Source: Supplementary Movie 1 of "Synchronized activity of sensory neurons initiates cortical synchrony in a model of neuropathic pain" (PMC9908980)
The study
The authors use a mouse model of neuropathic pain, spared nerve injury (SNI), in which two branches of the sciatic nerve (tibial and common peroneal) are tied and cut and the sural branch is left intact. They record activity in sensory neurons and in the somatosensory cortex, and test how the two relate to pain-like behaviour.

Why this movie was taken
It shows sensory neurons of the left lumbar 4 dorsal root ganglion (DRG) in an awake Thy1-GCaMP6s mouse, imaged by two-photon microscopy through an implanted window. GCaMP6s (grey, brighter when calcium rises) is expressed in a subset of DRG neurons; the bright outlines are their cell bodies. Labels give the session: the first frame is "Pre-SNI", the last "SNI 3 days". The paper also imaged at 3 hours and 1 day; whether these are included is unsure from the two frames seen. The printed clock goes from 00:00 to 01:15 (probably min:s) and probably restarts for each session. Imaging was at 1.3–1.7 frames per second. Scale bar 50 µm.

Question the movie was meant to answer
Does the calcium activity of DRG neurons, singly or as a population, differ before and after the nerve injury, and if so how?

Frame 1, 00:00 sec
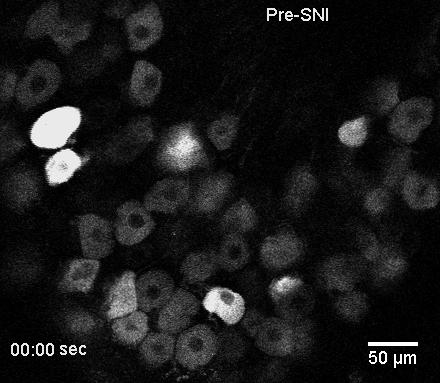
These are cell bodies of primary sensory neurons in the L4 ganglion, which carry touch, body-position and pain signals from the hindlimb. Each normally has one axon that splits, one branch running to the periphery and the other to the spinal cord. Spikes travelling between them can also invade the cell body and open voltage-gated calcium channels, and GCaMP6s reports the resulting calcium rise. The cell bodies receive almost no synapses and are wrapped in satellite glia (unlabelled here), so neighbours normally fire largely independently. SNI will cut many sciatic axons and spare others; the experiment asks whether this changes the neurons' firing, singly or together.

Before injury, the ganglion looks mostly quiet: dozens of somata, roughly 25–45 µm across, show only faint cytoplasmic GCaMP6s, many around a dark nucleus that largely excludes the sensor. A few scattered neurons stand out, including a saturated one beside a bright neighbour and another with bright cytoplasm around a clear nucleus. They may hold elevated calcium from recent spikes, perhaps evoked by the awake mouse's movement or posture, or simply express more sensor. The saturated cell's filled nucleus could be clipping or sensor leaking in. Only changes over time can separate activity from steady brightness.

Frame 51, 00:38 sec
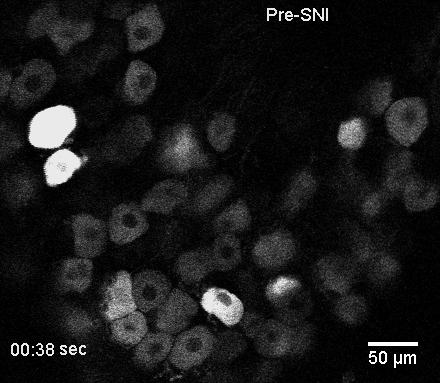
Before injury, the ganglion stays mostly quiet, and its clearest activity comes from one neuron. A squarish soma at the edge of the lower cluster rises slightly at 5 s, then brightens from 9 s to about 2.4 times its starting level near 11–12 s around a still-dark nucleus. It is nearly back by 19 s and makes another small rise at 22 s. It probably fired several short bursts that let calcium into the cell body, with pumps and buffers clearing it in between. The sharp neuron just above it stays flat, so the excitation did not spread there. A dim blurred soma below it flickers up slightly at some of the same moments, so the activity may be weakly shared. The trigger, perhaps a limb movement or touch, cannot be seen.

A blurred soma near the centre holds its brightness until about 25 s, then dims through 38 s. That could be calcium recovering, but this cell lies out of focus, so slow drift could contribute.

The other standout neurons barely change, which favours high sensor expression or sustained calcium over brief spiking, though the saturated cell could hide fluctuations.

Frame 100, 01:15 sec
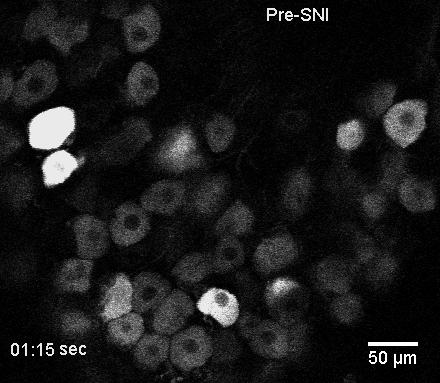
Before injury, a few scattered neurons rise together once, weakly, and the ganglion is otherwise quiet. Near 39 s, within one frame, the squarish soma at the edge of the lower cluster doubles in brightness. The large soma at the far side rises by about 40%, and the blurred soma below the squarish one and a small soma near the centre rise by about a quarter. The neuron just above the squarish one stays flat, and other cells keep their cross-sections, so calcium entry explains this better than a focus shift. These cells are far apart, so a common drive such as a limb movement, which uninjured axons would report normally, is likelier than spread between neighbours. The squarish soma fades by 50 s and rises slightly again near 61 s.

The large far-side soma, about 40 µm across, stays raised and is brightest near 75 s, while its small bright neighbour does not follow. Its size suggests a myelinated touch or body-position neuron, perhaps still driven by posture.

The persistently bright cells remain bright. The baseline is therefore mostly individual activity, with one small shared event.

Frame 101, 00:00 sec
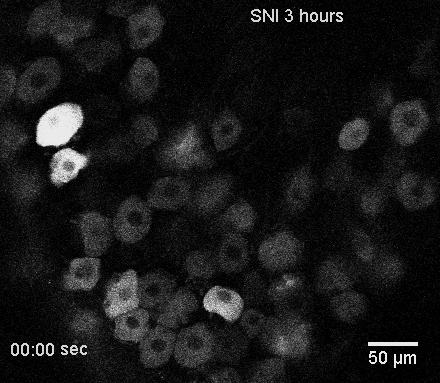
Three hours after nerve injury, the ganglion still holds the same neurons, and this first frame shows no group of them raised together. The paired bright cells, the notched soma and most of the lower cluster can be matched to their pre-injury positions, so cutting the distal axons has not visibly removed their cell bodies. Injury signals carried back along axons, and the gene changes they trigger, have probably only begun.

Several bright neurons are dimmer, including the large soma at the far side, whose nucleus now stands out clearly. Its earlier rise may have subsided, but its small neighbour has dimmed too, so a changed focal plane or imaging settings could contribute. The saturated cell now shows a faintly darker nuclear area and its bright neighbour a distinct one, suggesting that their filled nuclei were at least partly clipping. One frame cannot show whether firing has changed; that needs transients over the coming minute.

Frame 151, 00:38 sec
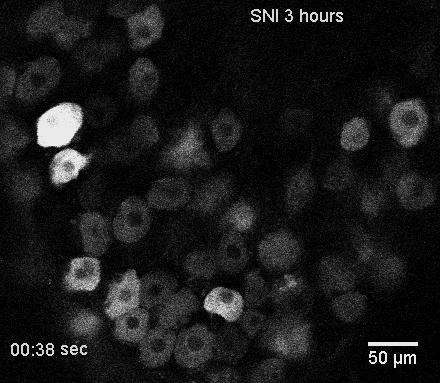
Three hours after injury, a small, scattered group of neurons fires together again and again. The squarish soma at the edge of the lower cluster rises at about 10, 15, 20, 23, 31 and 37 s. The large far-side soma, the blurred soma below the squarish one, a small soma near the centre and several nearly invisible cells mostly rise with it, within a frame or two. The largest of these events, at 31 s, more than doubles the faintest members, and most fade within 2–4 s as pumps and buffers clear calcium.

The neuron just above the squarish one, the notched soma and other clear-nucleus cells keep their brightness and cross-section throughout, so calcium entry explains the rises better than a focus shift. The members mostly do not touch, which favours a shared drive, such as limb movement or volleys from the damaged nerve, over spread between neighbours.

Recognisably the same squarish and far-side cells rose together once before injury, so this may be an existing group recruited more often. Most neurons stay unchanged, so any early effect of injury involves a minority.

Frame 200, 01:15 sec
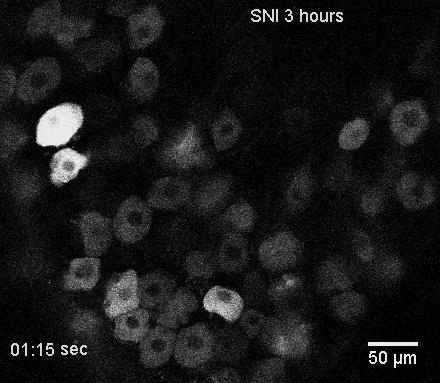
Three hours after injury, the same small group keeps firing together in brief events. After the 37 s episode the squarish soma, the blurred soma below it, the small central one and the large far-side soma dim by 44 s. The squarish soma and the small central one rise weakly near 48 s. All of them brighten again near 53 s, together with the nearly invisible cells, and once more near 65 s. Each event recovers over a few seconds, as expected when calcium is cleared after a short burst.

The squarish soma keeps its sharp outline and dark nucleus, and the neuron just above it does not change, so calcium rather than focus explains these cycles. Repeated joint rises strengthen the case for a common, intermittent drive, though the movie cannot show whether it comes from limb movement or from the injured axons.

The saturated cell, its bright neighbour and the notched soma stay bright without following the group, and most other neurons remain dim. Co-activation has become more frequent than in the pre-injury stretch but still involves few cells.

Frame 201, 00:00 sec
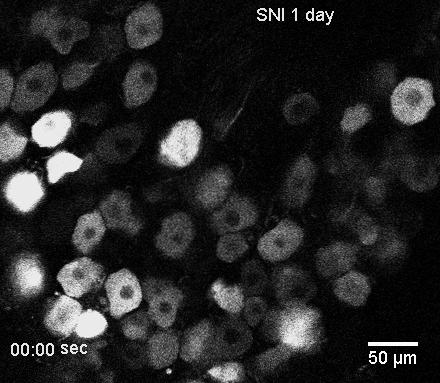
One day after injury, the ganglion starts with many more neurons at high GCaMP6s signal than at baseline or 3 hours. Several somata near the paired bright cells and in the lower cluster are now near saturation where only faint or blurred cells were seen before, and the large far-side soma is brighter. These neurons may hold raised calcium from ongoing firing: in other work, cut sensory axons and their somata become spontaneously active within about a day.

The imaged plane has also changed, however. The formerly blurred central soma is now sharp, while the notched soma appears as a smaller, dimmer section, so some "new" bright cells may simply have come into focus. The far-side soma's small neighbour has not brightened with it, which argues against a uniform gain increase alone.

The neurons' brightness differs widely, so any rise is uneven across cells. Cut and spared neurons cannot be told apart, and only changes over the coming minute can show firing or synchrony.

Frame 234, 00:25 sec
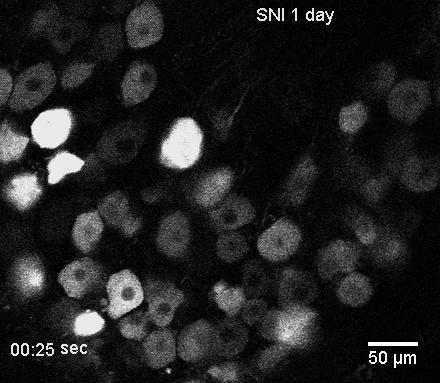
One day after injury, this stretch begins in the fading tail of one group event and contains a second. Over the first 4 s, the neuron beside the small saturated soma, the soma just above it, a faint ring-shaped soma and one at the ganglion's lower edge all fade, and the large far-side soma begins a slower decline. At about 13.6 s three of them jump again within one frame: the neuron beside the saturated soma nearly quadruples, and the soma above it and the distant ring-shaped one rise with it. They recover over several seconds, as expected when pumps clear calcium after a burst.

The large clear-nucleus soma between the bright cells and most other neurons hold steady, so a focus shift is an unlikely main cause, though slight tissue shifts occur. Two of these cells are adjacent and one is far away, so a shared drive is likelier than spread between neighbours alone.

Other neurons keep their own time. The large far-side soma does not join at 13.6 s and keeps falling to about a quarter of its starting level by 25 s, and a saturated soma in the bright group dims from about 17 s. The central soma rises to near saturation within a few seconds and stays there.

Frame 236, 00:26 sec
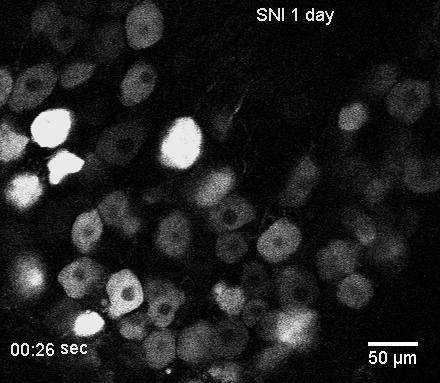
The ganglion shows no real change in calcium between 25 and 26 s: each neuron ends as bright as it began. The momentary reappearance of the neuron beside the small saturated soma, the bright far-side soma and the faint ring-shaped soma is not an event in the tissue, because that single image is identical, down to its noise, to the one that opened this session and sits out of order. Real GCaMP6s signals in these somata take seconds to fall, as the same cells showed after 0 and 13.6 s.

The far-side soma therefore remains low after its long decline, the neuron beside the small saturated soma remains recovered, and the central soma remains near saturation, with sustained calcium or strong sensor expression both possible there.

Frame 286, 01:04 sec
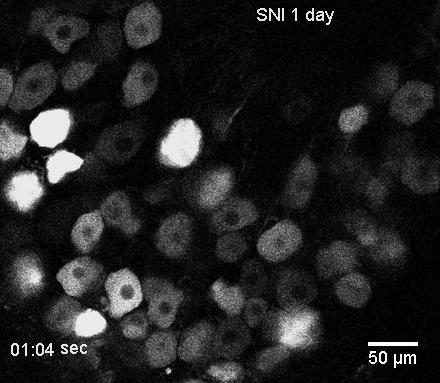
One day after injury, a group of neurons fires together repeatedly, ending in a large event. At about 36 s and again at 48 s, the neuron beside the small saturated soma brightens sharply and a distant ring-shaped soma rises with it. The soma just above joins clearly the first time, and a blurred far-side soma the second. From 57.6 s about a dozen neurons follow. The neuron beside the saturated soma and a small central one lead, the ring-shaped soma, the soma above and one at the ganglion's lower edge follow within a second, and an elongated soma, the far-side soma and its small neighbour peak 2–3 s after the start. By 64 s most have nearly recovered, as expected when calcium is cleared after a burst.

The soma with the large clear nucleus stays within a few percent of its brightness. A few cells change cross-section around 59–60 s, so some tissue shift accompanies the event but does not explain it.

Many members lie far apart, which favours a shared drive, such as movement or a volley from the injured nerve. The staggered start suggests continuing drive or slow local coupling. In SNI mice, clustered firing occurs almost entirely in injured neurons and can be triggered by blood-vessel motion inside the ganglion (PMC12140901), another possible drive.

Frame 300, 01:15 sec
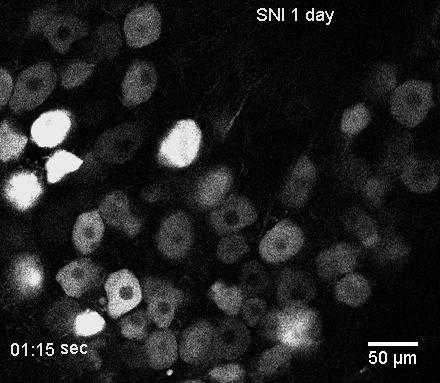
One day after injury, the neurons that fired together finish recovering, and no further group event follows before this stretch ends. The neuron beside the small saturated soma, still slightly raised at 64 s, settles near background by 75 s. The soma just above it and one at the ganglion's lower edge also return to their earlier levels. The cell with the large clear nucleus keeps its brightness, so this is probably the tail of calcium clearance after a burst.

Most of the bright group and the central soma stay near saturation, and one bright-group soma and the blurred one below it brighten again as the others recover. These cells do not follow the group event. They may hold sustained calcium from ongoing firing or express much sensor; clipping would hide small fluctuations.

Activity at one day is therefore episodic: brief shared events separated by quiet seconds, not continuous synchrony. The event at 58 s visibly involved more neurons, and larger rises, than any at 3 hours, although the changed imaging plane and the short recordings make growing co-activation only suggestive.

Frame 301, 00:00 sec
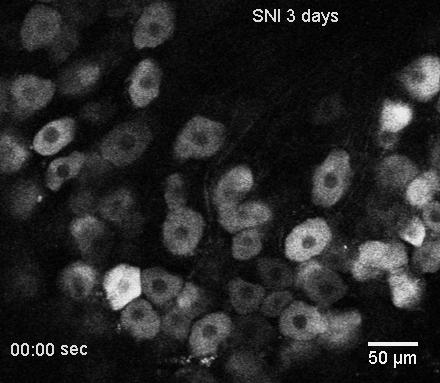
Three days after injury, the ganglion starts with its high-calcium signal in different neurons. The paired bright cells and the large soma above the centre, probably the central soma that was near saturation at one day, are now moderate, each with a clear dark nucleus. Meanwhile, the small neighbour of the former far-side soma and a cluster of partly touching cells below it are brighter. These opposite changes cannot come from a uniform gain shift. The dimmed cells probably held raised calcium at one day and have since recovered, although the imaged plane has shifted and could account for part of it.

The far side of the field is displaced by about 40 µm, so the large soma now at its edge is probably not the one followed before, which would lie outside the view, but a cell that was blurred beside it.

The cleared nuclei make leaky or damaged cells unlikely, and weaken the idea that fixed high sensor expression explained their brightness.

The bright far-side cluster could be neurons active together, or simply cells newly in focus. By three days, pain hypersensitivity is usually established in SNI, but one frame cannot show firing; shared rises and falls over the coming minute would.

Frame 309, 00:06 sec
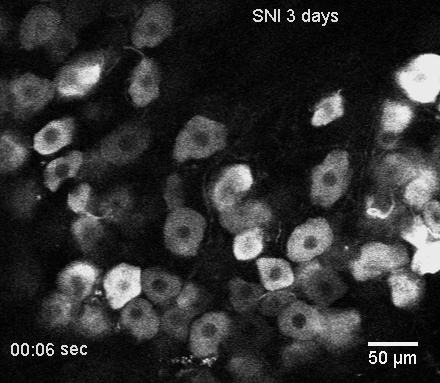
Three days after injury, the ganglion fires its largest group event so far. It is quiet until about 5 s, when an edge soma on the far side and a small round one below the centre rise first. Within the next second about fifteen scattered neurons brighten. The far-side soma and cells at that edge saturate, a nearly invisible angular soma becomes sharp, and a diamond-shaped soma next to the small round one rises with others across the ganglion. This speed fits spikes opening calcium channels. Thin processes also light up, including one leaving a small soma in the left group and a curled one on the far side, probably the coiled first stretch of a sensory axon.

The oval soma with the clear nucleus and several others keep their shape and brightness at this onset, so a focus shift or gain change cannot explain it. Many co-active cells lie far apart, favouring a shared drive, such as limb movement or a volley from injured axons; local coupling could help recruit the touching ones. Several cells bright at 0 s did not join, so starting brightness was a poor guide to participation. Growing synchrony after injury now looks more likely.

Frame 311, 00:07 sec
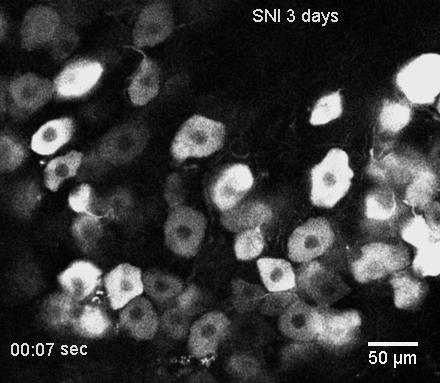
Three days after injury, the group event becomes a second, overlapping burst. The large oval soma right of centre, which had not clearly joined the event, doubles from moderate to near saturation in under a second. The elongated soma on the opposite side, the diamond-shaped soma below the centre and its small round neighbour had all dimmed slightly, then brighten again together, suggesting renewed spiking in several cells at once. A polygonal soma above the centre, the upper cell of the left pair and two somata in the lower clusters climb steadily through both bursts, so recruitment is staggered.

Impulses from the hindlimb should take well under a second to reach the ganglion, so delayed recruitment probably reflects continuing or repeated drive, or slower local coupling. The matched dip and rebound in separated cells favours a repeated shared drive.

The curled process now borders a brightening soma, supporting its identity as a coiled initial axon. Several clear-nucleus neurons barely change, which argues against a general gain or focus change, and the event remains selective.

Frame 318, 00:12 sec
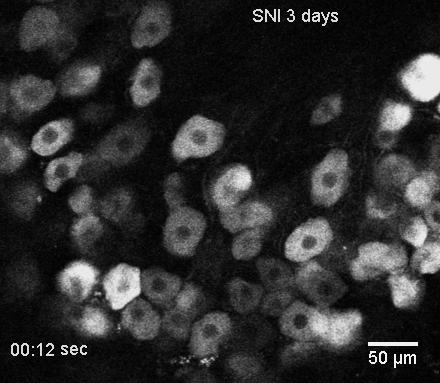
Three days after injury, the group event is ending, with neurons recovering at their own pace. The polygonal soma above the centre is among the last recruited, peaking at 9–10 s. The oval central soma, which has risen steadily since the event began, saturates by 8–9 s. The elongated soma opposite the far side stays bright until about 9 s. All then fade over several seconds. The diamond-shaped soma and its small round neighbour fall faster, losing most of their rise by 11 s.

The thin processes fade over the same seconds, in parallel with the somata. Through 9–12 s nearly all clear-nucleus cells that did not fire hold their brightness and cross-section, so calcium clearance explains the falls. The thin process ending at one such silent soma probably belongs to another neuron's axon, since that soma never changes.

The ganglion does move, but briefly: many cells change their cross-section for about one frame at 8.3 s, some 2 s after the neurons began to fire. The movement may be a reaction to the event, or part of a longer one that drove it, but the shift itself did not create the rise.

The far-side soma stays saturated until about 11 s. The polygonal soma in the lower cluster stays bright throughout, as it was before.

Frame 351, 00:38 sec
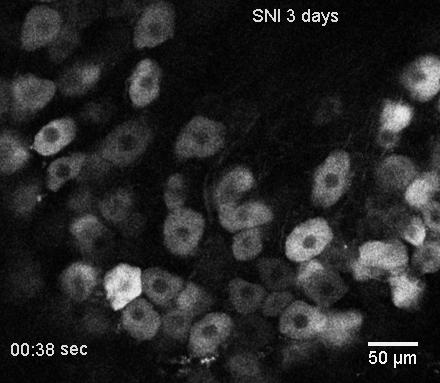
Three days after injury, the ganglion spends this stretch recovering from its large group event, with small shared episodes on the way. The far-side soma leaves saturation at about 13 s and falls over seconds to near its earlier level by 28 s. The central soma declines in parallel, as expected when pumps and buffers clear calcium.

Near 17 s and again near 21 s, the angular soma, a small soma in the left group and the coiled process brighten together, and the diamond-shaped soma joins the second time. They fade over the next few frames while non-responding cells keep their cross-section, so these are probably minor bursts in part of the same group rather than a focus shift.

At 25 s the large polygonal soma above the centre and the central soma rise together, with a slight rise in the upper cell of the left pair. All have faded by about 29 s with their outlines kept, so a smaller subset can fire without the rest. The soma beside the bright polygonal cell stays raised longest, until about 29 s, which suggests continued firing. The bright polygonal cell itself has not changed since before the event, so it shows no recovery; strong expression or clipping fits best.

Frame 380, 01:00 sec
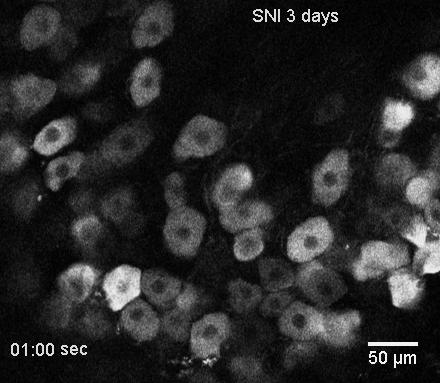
Three days after injury, the ganglion is mostly quiet until about 57 s, then several neurons begin to brighten ahead of 60 s. A small angular soma on the far side rises from about 43 s, peaks near 48 s and is back by about 54 s without the larger group. Around 51–55 s the central soma, the polygonal soma above the centre and the upper cell of the left pair rise slightly together. These three also rose together at 25 s, which suggests that they share an input.

A broader build-up follows. A lobed soma at the lower far side climbs slowly from 57 s, and the central soma steps up at 58 s. Then, within one frame at 60 s, an edge soma on the far side more than doubles, while a small round soma below the centre and the soma beside the bright polygonal cell also rise.

The oval cell with the clear nucleus and other non-responding cells keep their brightness and cross-section, which favours calcium entry in selected neurons, probably through shared drive. The edge soma and the small round soma were also the first to rise at 5 s, so this looks like the start of a recurring event rather than a new, separate group.

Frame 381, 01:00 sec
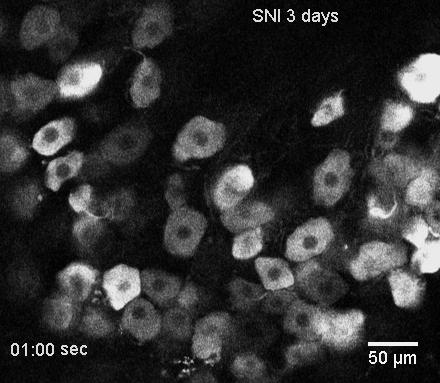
Three days after injury, the ganglion repeats its first large group event, and most members ignite in under a second. The large far-side soma goes from moderate to saturated and the elongated soma on the opposite side more than triples. The angular soma, the diamond-shaped soma below the centre and a small soma in the left group reappear sharply. The coiled process and the thin process of the left-group soma light up again too. Nearly all these cells took part at 5–7 s, and the edge soma and small round soma again led by about a frame, so the same ensemble has been re-engaged.

Two somata in the lower cluster change their cross-section slightly, so the tissue has begun to shift there. Elsewhere, cells that do not respond keep their outlines, nuclei and brightness, including the oval clear-nucleus cell, and the far-side soma keeps a trace of its nucleus as it saturates. Calcium entry therefore explains the jump far better than a focus shift.

Distant cells igniting together point again to a common drive. Limb movement or a volley from injured axons could supply it. Blood-vessel motion, shown to trigger clustered firing in SNI ganglia (PMC12140901), could as well.

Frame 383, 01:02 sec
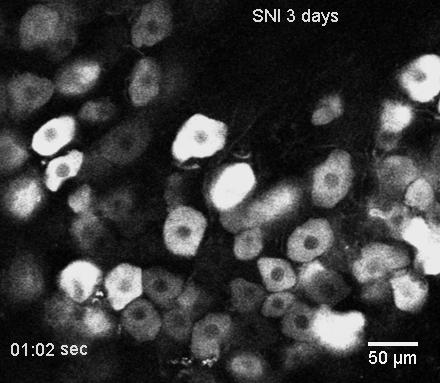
Three days after injury, the group event passes to a second set of neurons while some early members fade. The elongated soma and the small angular one on the far side dim steadily, and the diamond-shaped soma below the centre peaks at 61 s and has begun to fall by 62 s. Meanwhile the polygonal soma above the centre jumps to near saturation within about 1.5 s. Both cells of the left pair, a blurred soma beside the central one and the soma beside the bright polygonal cell also rise. The polygonal soma and left pair were slower than the others in the first event as well, so the order of recruitment partly repeats, probably through continuing or repeated shared drive or slower coupling.

The oval central soma started with the early cells and reaches saturation now, filling in over its nucleus. A lobed soma at the lower far side saturates too.

Many cells shift their cross-section for about one frame at 61.4 s, about a second after the mass ignition, so the mouse moved during the event. The polygonal soma and left pair keep their outlines as they brighten, so calcium entry explains their rise better than this shift. The oval clear-nucleus cell barely changes, so recruitment stays selective.

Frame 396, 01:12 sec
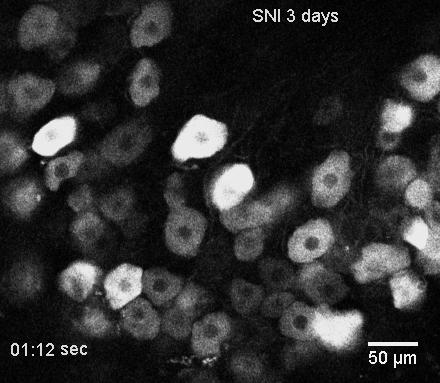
Three days after injury, the group event subsides, but its members recover very unevenly. The far-side soma fades steadily to its earlier level by about 68 s with its nucleus clear again, as expected when pumps and buffers clear calcium after spiking. In the left pair, the lower soma declines gradually from 62 s, recovers slightly near 69 s, then dims, while the upper one stays near saturation and its nucleus fills in. Their separate endings suggest that any local coupling is loose. The polygonal soma above the centre and the lobed soma at the lower far side also stay saturated, probably from continued firing or slow clearance, and the central soma begins to fade only by 72 s.

Near 68–69 s a smaller group fires again. A soma in the lower left cluster more than doubles, the soma beside the bright polygonal cell and the small left-group soma rise strongly, and the angular soma and coiled process rise weakly. They take two or three frames to build and several seconds to fade, and non-responding cells hardly change, so this is probably a minor burst rather than a focus shift. The diamond-shaped, elongated and far-side somata do not join, so it recruits only part of the ensemble.

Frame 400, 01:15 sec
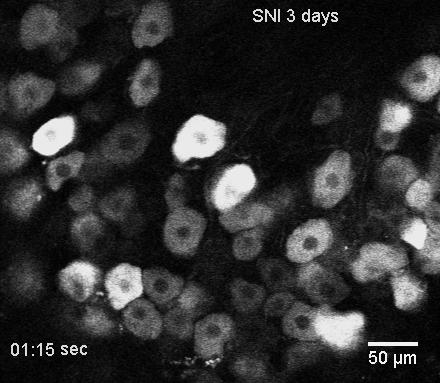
Three days after injury, the ganglion ends in slow recovery, with no large new group event. The upper cell of the left pair, the polygonal soma above the centre and the lobed soma at the lower far side stay near saturation with no measurable fall, and the central soma remains bright. More than ten seconds after their rise, this suggests continued spiking or slow calcium clearance, though clipping hides the true time course. The blurred cell beside the central one has declined steadily since its rise near 62 s, so its fading is recovery. The angular soma and a few left-group cells brighten slightly again. The oval clear-nucleus cell holds steady.

Across these stretches, activity goes from mostly individual cells with one weak shared rise before injury, to frequent small joint events at 3 hours, larger ones at one day, and the largest, recurring with many of the same cells, at three days. That supports growing co-activation after SNI, but single short stretches, changing imaging planes and unmeasured behaviour keep it provisional. The movie cannot show whether cut or spared neurons drive it, or whether it causes pain.

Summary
L4 DRG neurons relay hindlimb signals. Axonal spikes can invade their cell bodies and open calcium channels, and GCaMP6s reports the calcium that enters, until pumps and buffers clear it. Before injury, neurons acted mostly alone: one soma fired several bursts between 5 and 22 s, and only once, near 39 s, did it rise weakly with a few scattered cells. Three hours after SNI, a similar small group rose together many times, about every 5–10 s for much of the stretch, most clearly at 31, 37, 53 and 65 s. At one day, shared events occurred at 14, 36 and 48 s, and about a dozen neurons joined a large one from 57.6 to about 61 s. At three days, about fifteen neurons flared within a second at 6 s, with others joining until 9–10 s. Most of the same cells did so again from 60 s, and some stayed near saturation at 75 s. Shared drive, from movement, injured axons or vessel motion, probably recruited these distant cells, with local coupling possibly helping. Many neurons never joined, so recruitment stayed selective and the rises cannot be a general focus or gain change.

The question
The movie answers it largely at the population level. Activity went from mostly individual transients with one weak shared rise before injury (39 s), to frequent small joint events at 3 hours, larger ones at one day (58–61 s) and the largest, recurring ones at three days (6–10 s and 60–62 s). Among the tracked cells, the average correlation of frame-to-frame changes rose from 0.02 before injury to 0.04, 0.12 and 0.24. Singly, some neurons were brighter or slower to recover after injury, but unevenly and reversibly: cells bright at one day were moderate at the start of the three-day session. This supports growing co-activation. It remains provisional because this is one ganglion, with one short stretch per session, changing imaging planes, clipped signals and no sham-injured control. The frames cannot identify cut neurons or show pain. In other SNI mice, clustered firing was absent from sham controls and almost confined to injured neurons (PMC12140901).

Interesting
First, recruitment at three days is staggered in a partly repeatable order: far-side edge and small round somata led both events (5 and 60 s), while the polygonal soma above the centre and the left pair came about 1–2 s later. Continuing drive or slow coupling through satellite glia could set this order. Confidence is low with two events; faster, longer imaging with gap-junction block could test it.

Second, one cell of the bright pair was near saturation before injury and at one day, moderate for most of the three-day session, and bright or saturated again around 8 s and from about 62 s. Its brightness is therefore probably reversible calcium rather than fixed expression. Confidence is moderate, because its plane shifted between sessions; a calcium-insensitive reference dye and local sodium-channel block would help.

Third, at three days the clearest tissue movement followed the mass firing, by about 2 s in the first event (8.3 s) and about 1 s in the second (61.4 s), while the 3-hour events came without detectable movement. Firing may therefore precede a pain-like reaction, although limb movement that does not shift the ganglion would be invisible. I am confident of the timing, not its meaning. Hindlimb muscle recordings, volumetric imaging and nerve block distal to the ganglion, with retrograde labelling of cut axons, could separate these.

